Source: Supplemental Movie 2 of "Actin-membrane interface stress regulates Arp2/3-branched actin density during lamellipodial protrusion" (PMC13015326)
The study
The authors use mouse fibroblasts with fluorescently tagged Arp2/3 complex, which nucleates actin branches, to test how the substrate, adhesion signalling and mechanical conditions affect branched actin in lamellipodial protrusions.

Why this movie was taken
It is part of the basic comparison of two coatings, fibronectin (engages integrins) and poly-L-lysine (electrostatic attachment); this one is identified as the fibronectin condition from file order and appearance, as no label in the frames names the coating. A living mouse dermal fibroblast, unable to make its own fibronectin (Fn1 disrupted), is filmed on coated glass roughly one hour after plating. Single grey-scale confocal channel: ARPC2-mScarlet, an Arp2/3 subunit tagged at both endogenous alleles, so brighter means more Arp2/3 complex. One panel, 200 frames; the printed clock runs from 00:00 to 07:28 (read as min:s), about 2.25 s per frame. Scale bar 10 µm.

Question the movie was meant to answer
Where is the Arp2/3 complex in a fibroblast on fibronectin, and how does its distribution along the cell edge change over time as the edge moves?

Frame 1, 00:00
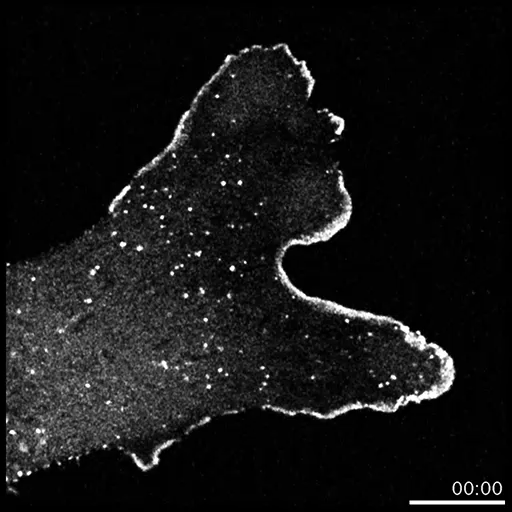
This fibroblast is pushing out several lamellipodia at once, and each is lined by Arp2/3 complex. At such edges, Rac-activated WAVE complex at the membrane switches on Arp2/3, which binds the side of an existing filament and starts a branch. The growing branches push the membrane, while the network flows rearward and is debranched, releasing Arp2/3 to the cytosol. Integrins bound to fibronectin can grip that network and signal to Rac. Since the cell makes no fibronectin of its own, the coating should dominate that input. The movie asks where Arp2/3 sits and how its distribution follows edge movement.

Here ARPC2 is concentrated in a rim roughly 1 µm deep around the lobes, widest at the tip of the lower arm and on the middle lobe, and continuous through the concave bay between them. Assembly is therefore not confined to the convex tips. The rim is missing along the flanks near the cell body and breaks up in the cleft below the upper lobe, so the edge is already divided into active and quiet stretches. Dimmer, diffuse signal inside is probably unbound complex, stronger where the cell is thicker; scattered puncta are probably endocytic sites or endosomes. One frame cannot show which stretches are advancing.

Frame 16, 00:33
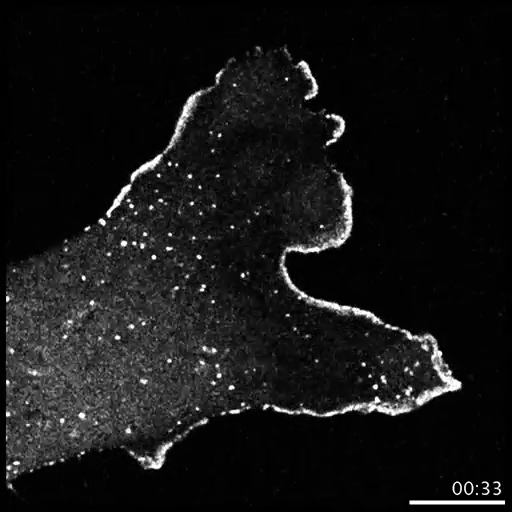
Branching is being redistributed along the edge within seconds. The middle lobe advances into the bay: its lower corner moves out about 1.4 µm behind a deep, graded ARPC2 band, the profile expected when new branches assemble at the membrane and are then removed rearward. The band thins along the underside by 00:33.

The lower arm gains about 0.7 µm until about 00:22, then its front face withdraws, leaving a sharp point. ARPC2 thins to a beaded rim there but does not vanish, so Arp2/3 presence does not by itself mean net protrusion; retrograde flow, weak adhesion or folding into a ruffle could outpace assembly. The bay likewise keeps its rim while barely moving.

The upper lobe loses most of its rim at the apex, where the outward-facing side slips back by up to about 1 µm, while a crescent of ARPC2 persists on the side facing the cleft. Its outer flank brightens and bulges about half a micrometre. Local WAVE/Rac activity has probably shifted, though competition for limited Arp2/3 is possible.

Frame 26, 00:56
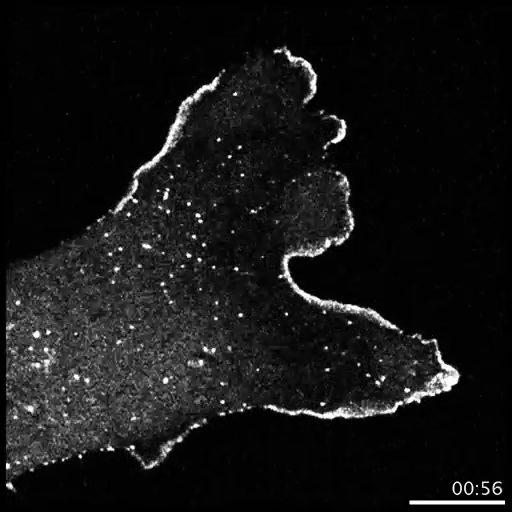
Branching is now working along the sides of the lower arm rather than across its front. The arm's underside bulges out about 0.7 µm over a broadening, graded ARPC2 band, as expected if new branches form at the membrane faster than the network is cleared, while the stretch of underside nearest the tip draws back by a similar distance. The front face thins to a narrow rim without advancing. From about 00:45 its sharp point blunts and fills with ARPC2, without net gain, so this is probably compressed or folded network, such as a small ruffle. Puncta behind it brighten, then fade within about 20 s, compatible with endocytic or vesicle-associated actin.

The middle lobe stalls, its distal rim becoming thin and beaded. On the upper lobe, the outer flank gains roughly half a micrometre while its proximal end withdraws, and the rim spreads back around the inner part of the apex; the apex's outer side, where the rim stays broken, slips back instead. Flank and inner apex gaining together favours local WAVE/Rac control over competition between those two sites, though dimming elsewhere keeps a shared limit possible.

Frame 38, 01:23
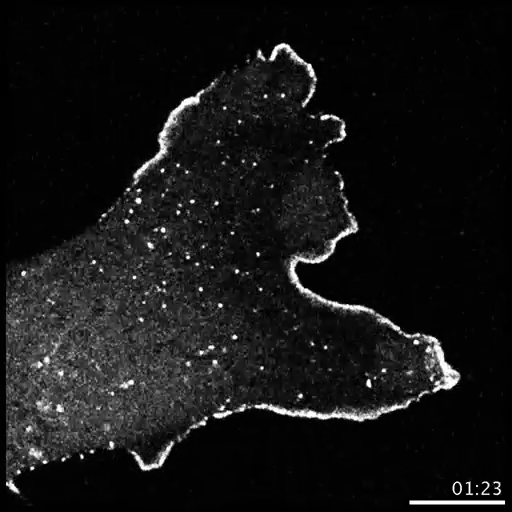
Arp2/3 activity is breaking into shorter stretches with different outcomes. On the upper lobe's outer flank, ARPC2 is lost from both ends of the active stretch while the middle bulges out about 0.8 µm over a graded band, suggesting that local branching outpaces network clearance there. The apex also advances slightly and regains a continuous rim on its inner side.

The lower arm's front loads ARPC2 from about 01:05, yet its tip gains nothing. The band thickens inward, and by 01:23 an inner arc is separating from the edge. This strengthens the ruffle interpretation, although rearward-flowing network could look similar.

The bay floor creeps forward about 0.7 µm with its rim intact, so its persistent branching does yield slow protrusion. Beside it, the middle lobe's proximal underside advances while its thin, beaded distal face slips back about 0.7 µm, leaving a pointed corner. Differences in adhesion or membrane load could explain why rich ARPC2 moves one edge but not another; this channel cannot separate them.

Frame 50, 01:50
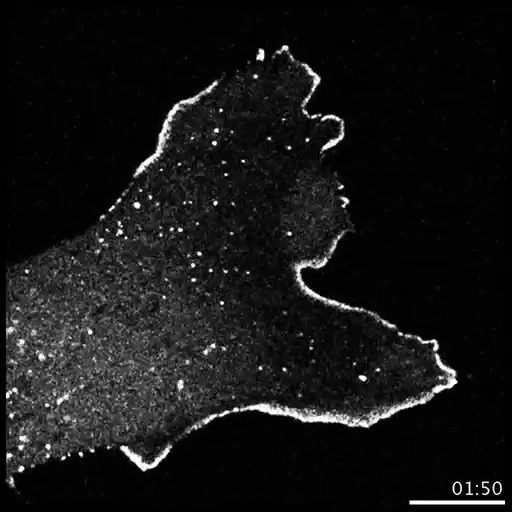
The fibroblast is clearing Arp2/3 from the arm's tip while its underside keeps building. The thick ARPC2 band at the tip breaks up between 01:23 and 01:37. Its inner arc fragments rather than travelling rearward intact, and the front face hollows as the point draws out into an ARPC2-lined spike. The spike reaches about 0.7 µm further by 01:41 and is gone again by 01:50, leaving a narrow rim and no net gain. This fits a ruffle collapsing and its network being debranched, with an extension too poorly anchored to last, though ordinary disassembly of stalled network is possible. Meanwhile the distal underside advances about 0.7 µm over a broad, graded band, and the bay creeps forward again by a similar distance.

The middle lobe's distal face loses nearly all its rim, leaving isolated spots and a faint corner, and slips back about half a micrometre toward the cleft, while its underside still moves into the bay. On the upper lobe, the apex rim thins and turns ragged; the outer flank's rim extends toward it with little advance. ARPC2 also becomes continuous through the cleft to the small lobe, so branching probably restarted there.

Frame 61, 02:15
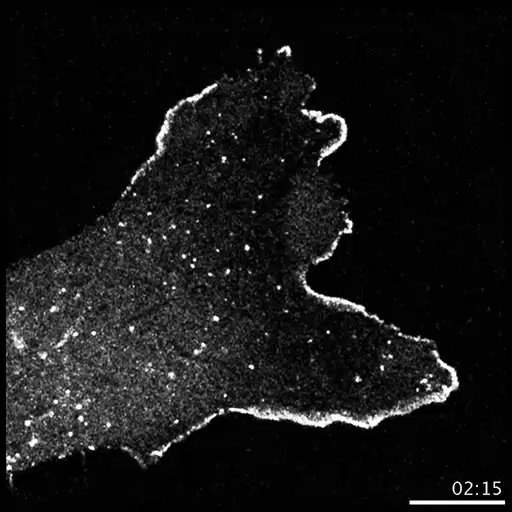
The arm's tip goes through a second load-and-clear cycle, and this time protrusion resumes, mainly on the underside of the point. ARPC2 piles into a compact clump at the point by about 02:00, then the clump separates inward and breaks into puncta. A continuous, rounded rim replaces the ragged front, whose hollow fills by only about 0.3-0.5 µm, while the flank of the point facing the underside gains nearly 1 µm. A collapsing ruffle or small endocytic structures could leave such puncta. New branching at a reorganised edge probably drives the filling, with clearance of the stalled network perhaps permitting it.

Near the bay, the arm's upper side thickens its rim and advances about half a micrometre, while the rim weakens where the bay meets the middle lobe. That lobe regains ARPC2 at its distal corner without clear protrusion, and its rimless cleft-facing side begins to draw back.

The upper lobe loses its inner-side rim and keeps only two bright spots at the apex, and that inner edge draws back about 1 µm, while the neighbouring small lobe's rim thickens. The projection near the cell body also loses ARPC2 from its tip with little retreat, so branch loss need not mean immediate withdrawal.

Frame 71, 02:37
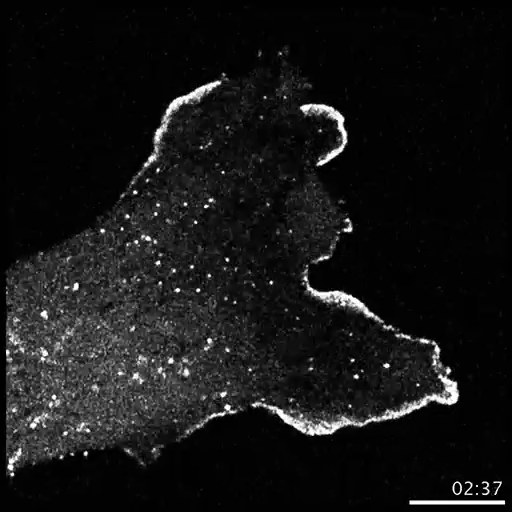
The fibroblast is concentrating branching into a few short stretches; these advance, while edges that lost their rim now give way. The lower arm's underside, active along most of its length at 02:15, focuses into one bulge that gains about 1 µm over a deep, graded ARPC2 band. The proximal end of that stretch dims and withdraws by a similar distance. On the side facing the bay, the rim thickens as the edge gains about 0.7 µm, while the bay floor stays put. The upper lobe's outer flank and the small lobe's upper side also broaden their bands and advance modestly.

Between those two fronts, the last bright spots at the upper lobe's apex fade and the dim, rimless apex shrinks from both sides. The middle lobe's rimless cleft-facing side likewise draws back about 1 µm. Retraction where branching has stopped is expected once contraction or membrane tension is no longer opposed.

The tip's recovery was short-lived. The inner puncta fade within about 10 s, then from about 02:31 the front face turns beaded and hollows again while ARPC2 gathers into a clump at the point, which bulges toward the underside without reaching further forward. This third loading without forward gain suggests a recurrent stall, perhaps repeated ruffling at poorly anchored membrane.

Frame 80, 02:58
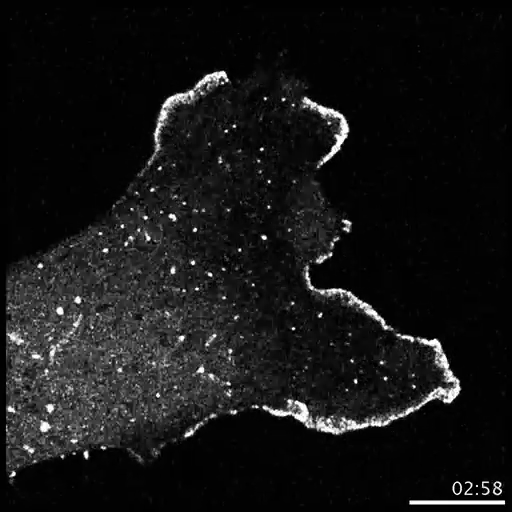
Active stretches are now sliding along the edge rather than holding position. The underside bulge gives way at its proximal end, where the edge withdraws about 0.8 µm and ARPC2 rolls into a compact loop from about 02:46. Lost adhesion with folding of the stalled network could produce this loop, though a small ruffle or pinocytic cup would look similar. Meanwhile the deepest point of the bulge shifts 2-3 µm toward the tip. Facing the bay, the thick band thins and spreads the same way with a modest gain, as if activation propagates to neighbouring membrane while older network is cleared.

The arm's front resumes protrusion from about 02:51: its beaded, hollow face becomes a continuous, thickening rim and gains about 0.7 µm. The clump persists, so this recovery did not require clearing it first.

The upper lobe's outer-flank band lengthens distally and advances about 1 µm, ending in a bright shoulder. The apex beyond that shoulder does not reload: it stays dim and rimless and keeps receding, by almost another micrometre on its cleft-facing side. The middle lobe's cleft-facing side also continues to withdraw, while its beaded distal corner holds.

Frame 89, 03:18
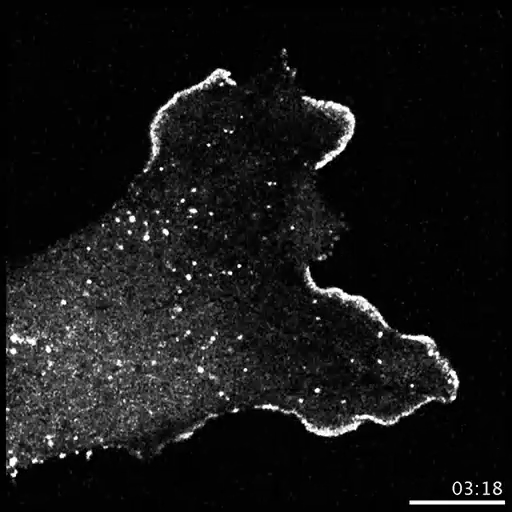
The lower arm's underside splits its active stretch in two. From about 03:04 a notch forms in the single bulge and draws back roughly half a micrometre, while its flanks each advance by about as much. The graded ARPC2 band narrows to a thin rim that still lines the notch, so branching alone again does not set edge direction; local adhesion loss or membrane load probably matters. The proximal loop compacts to a spot and disappears by 03:18, consistent with folded network being debranched or a cup closing.

The arm's front fills and rounds until about 03:09 as its clump merges into the rim, then its upper face flattens, beads and retreats: protrusion lasted about 20 s. The bay-facing flank instead thickens its band and gains about 0.4 µm.

The middle lobe loses its last rim, on the bay-facing corner, to scattered spots while its dim interior persists; that corner has barely moved, unlike the cleft-facing side, which lost its rim earlier and has already drawn back. The upper lobe's flank smooths outward as its rim extends proximally, and the small lobe advances by more than 1 µm on its upper side, recovering its lower side. These opposing fates favour local control of branching.

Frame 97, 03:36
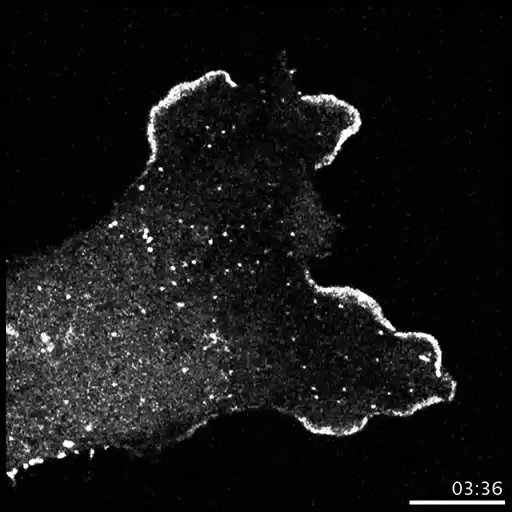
The arm's front is being divided: branching rebuilds its upper shoulder while the face just below gives way. From about 03:29 the beaded upper rim becomes a smooth, continuous ARPC2 band that rounds outward, but the adjoining face withdraws about 1 µm, leaving the old point as a dim knob with a narrow rim. A new spot behind the shoulder could be folded network or an endocytic structure. On the underside the notch deepens as its distal flank retreats about 1 µm, reversing its recent gain, and the proximal rim fades.

Deep, graded bands again mark the gains of 0.7-0.8 µm on the bay-facing flank and the upper lobe's distal shoulder. Beyond that shoulder the rimless apex has shrunk to a narrow spike carrying a few dim beads, with the edge on either side roughly 3 µm behind its position at 01:23. The small lobe advances at its tip and upper side but loses ground below, despite a beaded rim. The middle lobe's scattered spots fade and its distal edge slips back slightly.

In the cell body, puncta rearrange within seconds while larger clusters persist, which favours moving endosomes, where Arp2/3 is known to act through WASH (PMC8047104), though individual puncta cannot be followed.

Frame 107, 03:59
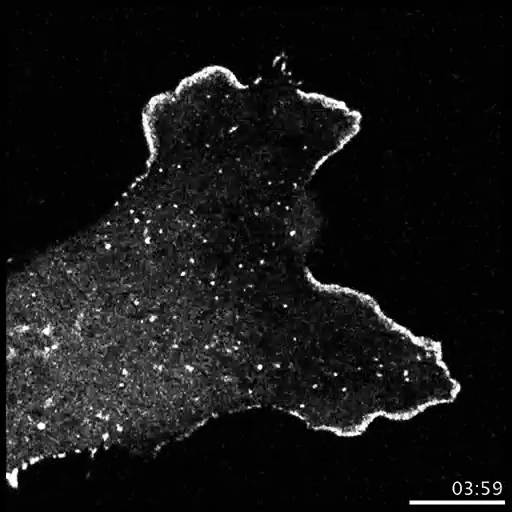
The fibroblast is now withdrawing the last part of the middle lobe. Its bay-facing corner, rimless since 03:18, draws back about 1.4 µm, gradually, following the cleft-facing side that lost its rim and retreated earlier. Residual network and adhesions probably held each part for a while before retrograde flow, contraction or membrane tension won, so local branch loss appears to permit retraction with a delay.

The upper lobe splits its active stretch, as the arm's underside did. A broad, graded ARPC2 band runs from its outer flank to its distal shoulder until about 03:47; then a notch forms as the middle stalls and slips back slightly, keeping a narrow rim, while flank and shoulder each gain about 0.6 µm. Local loss of grip or raised load could explain this. ARPC2 returns along the narrow spike left at the apex and in spots at its base, an early sign of renewed branching there.

The arm's rebuilt shoulder folds over, turning beaded and jagged, while ARPC2 returns to the old point and the indented face between them partly fills. The valley on the bay-facing flank also fills. Below, the proximal underside retreats while the distal flank re-advances. Beads appear along the previously quiet flank near the body, possibly restarting branching.

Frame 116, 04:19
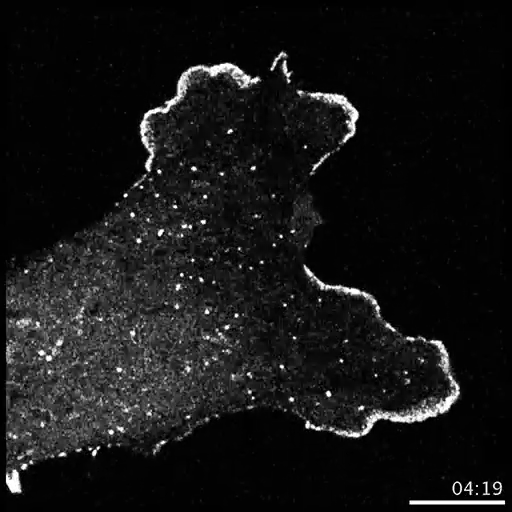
The arm swings its main branching effort to the distal underside, which now protrudes fastest. From about 04:10 its thin ARPC2 rim deepens into a broad, graded band while the edge gains about 1 µm, so loading and advance rise together. The older bulge beside it barely moves under a thinner rim. The front recovers too: the jagged shoulder and indented face round out with a smooth rim, gaining about half a micrometre, while the old point holds still. On the bay-facing flank, the valley reopens as its rim thins.

The upper lobe's notch widens because the adjoining corner of the outer flank withdraws about 1 µm. The distal shoulder's band meanwhile slides toward the shrunken apex, gaining about 1 µm on that side, which fits activation spreading along the membrane. The spike at the apex becomes lined by ARPC2 on both sides, so branching has restarted there too, still separated from the shoulder by a dim gap. The small lobe's pointed tip blunts as its upper corner fills. The rimless middle lobe recedes by a further 0.7 µm.

The beads on the flank near the body mostly fade without forming a rim, so that possible restart did not develop.

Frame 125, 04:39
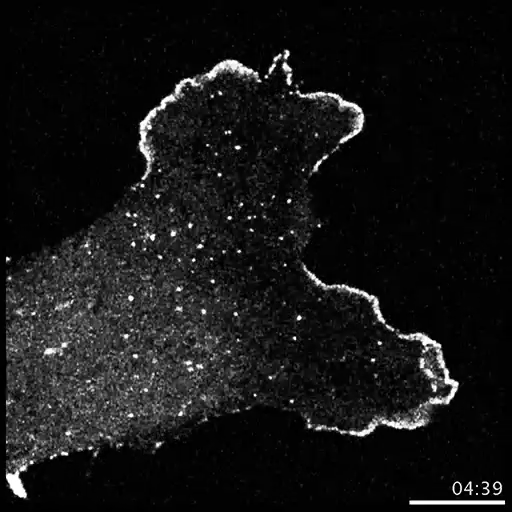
The arm's front is folding back on itself, the clearest ruffle-like event so far. From about 04:19 the bright rim itself peels away from the edge and runs inward, nearly 2 µm in 9 s over the middle of the face. From about 04:26 a row of beads marks a new outer edge up to about 0.9 µm behind the old one, and by 04:39 beads and inner arc enclose a loop about 5 µm long, with the arc slowing sharply. At its fastest the rim moves at 9-13 µm/min, beyond the 0.5-7 µm/min reported for lamellipodial retrograde flow in other cultured cells (PMC2535565), which favours membrane and network folding over simple rearward transport. It could become a macropinocytic cup, but no closure is visible. The outer edge has lost ground overall, so branching there probably feeds the fold instead of extending the contact with the coating.

The distal underside gains another half micrometre, then its outer corner loses its sharp rim to a hazy patch, suggesting branching is failing at the membrane while older network remains; lifting from the focal plane is possible.

On the upper lobe, the notch partly fills while the bulge beside it withdraws about 1 µm, smoothing the edge, and the shoulder's band creeps on toward the apex spike. The small lobe's tip advances as its upper side indents. The rimless middle lobe keeps receding.

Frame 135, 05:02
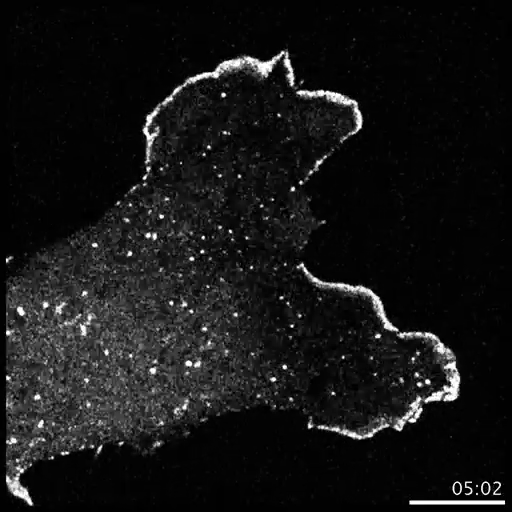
The fibroblast resolves the fold at the arm's front and then protrudes there again. The inner ARPC2 arc breaks into separate spots by 04:44 and never rounds up into a closed vesicle, so a collapsing ruffle now fits better than a macropinocytic cup. As the arc goes, the outer rim thickens into a deep band and the front face gains more than 1 µm, while the old point still holds. A few spots remain behind it at 05:02, possibly folded remnants or endocytic structures.

The distal underside does the reverse: its hazy corner withdraws 1-2 µm, mostly after 04:46, and crumples into bright, doubled strands. Branched network is therefore still abundant during retreat, which favours lost grip and folding over the failed branching proposed at 04:39.

The bay-facing flank advances about half a micrometre under a thicker band. On the upper lobe, the notch on the outer flank fills. By about 04:44 the shoulder's rim reaches the re-lined apex spike, making one continuous ARPC2 line across the gap, and the valley between them then advances about 1 µm. Branching has thus spread back into an apex that had lost its rim. The proximal flank draws back slightly. The small lobe's upper indentation fills too.

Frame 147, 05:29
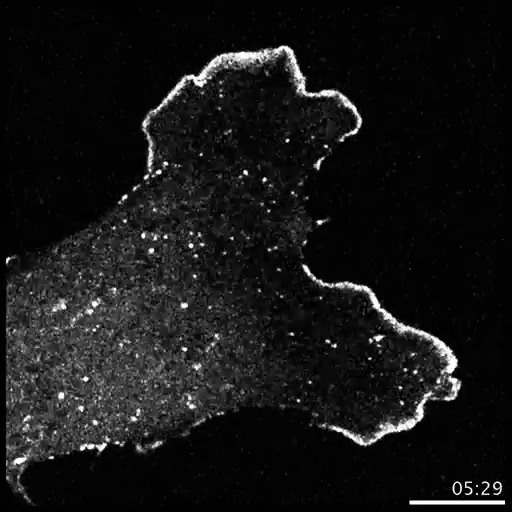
The upper lobe turns its two linked branching sites into one broad front. The valley between the apex peak and the neighbouring bulge advances about 1 µm over a deep, graded ARPC2 band, leaving a nearly straight edge, and the apex also gains ground on its cleft-facing side, so the apex has been rebuilt close to where it stood at the start of the movie. From about 05:06 a notch opens where this front meets the outer flank. The flank itself straightens and barely moves under a narrow rim, so advance again goes with a deep band rather than with mere presence of Arp2/3.

The arm recovers grip unevenly. Its crumpled distal underside unfolds into a smooth band, and the bulge next to it gains up to 0.8 µm; the valley behind the front fills. The old point is pinched from both sides into a looped, ARPC2-bright knob, probably folded, poorly anchored network.

On the small lobe, the lower side hollows as its beads give way to a compact patch from about 05:11. A thin, ARPC2-dotted spike now marks the site of the withdrawn middle lobe, perhaps a retraction fibre. The projection near the cell body loses ARPC2 and thins after about 05:15, while nearby edge brightens, consistent with local switching of activation.

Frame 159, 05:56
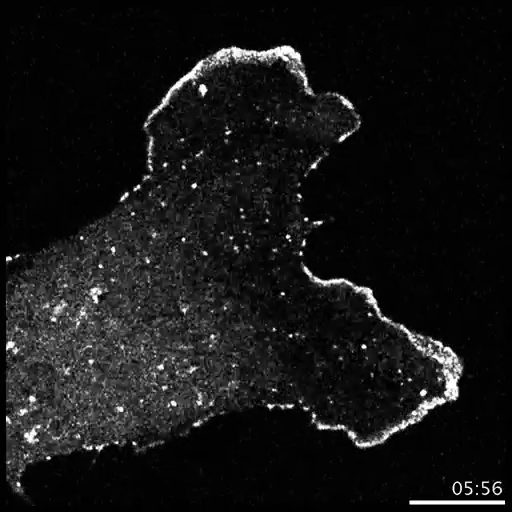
The fibroblast is erasing the indentations that divided its fronts. On the upper lobe, the notch beside the outer flank closes by about 05:47 as a deep ARPC2 band extends through it and the edge gains about 0.8 µm. The bright material at its base stays behind as a compact spot just inside the new margin, probably folded network or a small endocytic cup overtaken by protrusion. The apex also broadens slightly into the cleft.

On the arm, the gap above the looped knob fills by about 05:38, and the valley below it then advances about 0.7 µm. Branching on both sides thus absorbs the knob into one front instead of clearing it. The front's band loosens after 05:42, and after about 05:44 the upper shoulder, which had just gained about 0.8 µm, collapses back by about 1 µm within some 7 s. By 05:56 an inner ARPC2 strand lies behind a hazy outer zone along it. Such rapid inward movement resembles the fold of 04:19-04:39 and suggests another ruffle.

The bay-facing flank meanwhile thins its rim and slips back around half a micrometre, and the small lobe's upper rim fades without clear retreat.

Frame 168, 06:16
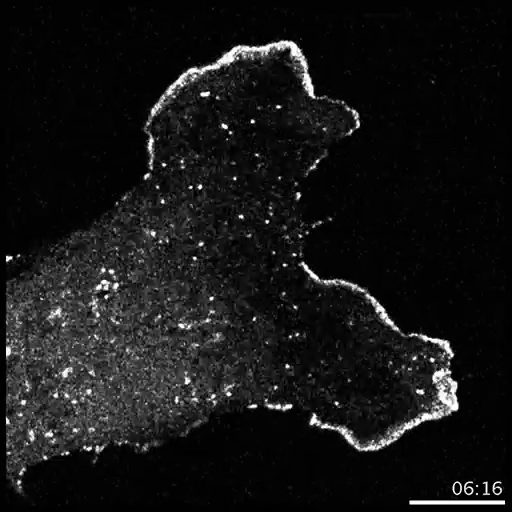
The arm's fold collapses, and by 06:16 the front has not recovered. By 06:00 a sharp ARPC2 rim forms outside the inner strand, enclosing a small loop; the strand then breaks into puncta by about 06:09, again with no closed vesicle, supporting the ruffle reading. The front face next turns jagged and withdraws about 1 µm, while ARPC2 gathers into a bright, doubled clump at the point. So the knob's absorption at 05:56 was temporary, and clearing a fold does not at once restart advance: poor anchorage there is probably recurrent.

On either side, branching still drives protrusion. The underside gains 0.3-0.7 µm along the bulge and about 1.2 µm beside the point, and the bay-facing flank about 0.6 µm, under deepening bands.

On the upper lobe, the apex advances about 0.7 µm, but a shallow dip near the closed notch draws back by a similar distance with its rim intact. The spot left inside the margin persists nearly in place, which argues against free carriage by rapid retrograde flow. The small lobe's upper side, whose rim faded first, slips back about 0.7 µm; its lower rim fades too.

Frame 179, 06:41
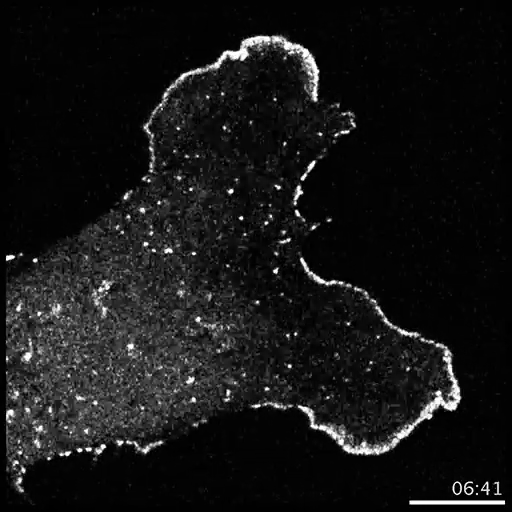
The arm's front recovers after a delay. By about 06:25 a continuous ARPC2 rim spans the jagged face, and by 06:32 it has advanced about 0.7 µm while the clump shrinks behind it and fades, probably debranched. The gain is again brief. By 06:41 the shoulder withdraws about half a micrometre and the underside is pinched by nearly 1 µm beside the point, recreating a bright knob, as expected if anchorage there keeps failing.

Branching meanwhile spreads proximally along the underside: the gap in its rim closes by about 06:25 and the bulge's proximal side gains about 0.8 µm under a graded band. The bay-facing flank thins and stalls.

The upper lobe's apex advances about 1 µm outward and toward the cleft over a deep band, which makes the dip beside it stand out around a bright clump, probably folded network. The small lobe's rim fragments and its sides draw inward by more than half a micrometre, as expected where branching fails, while ARPC2 returns along the concave edge below it, without advance.

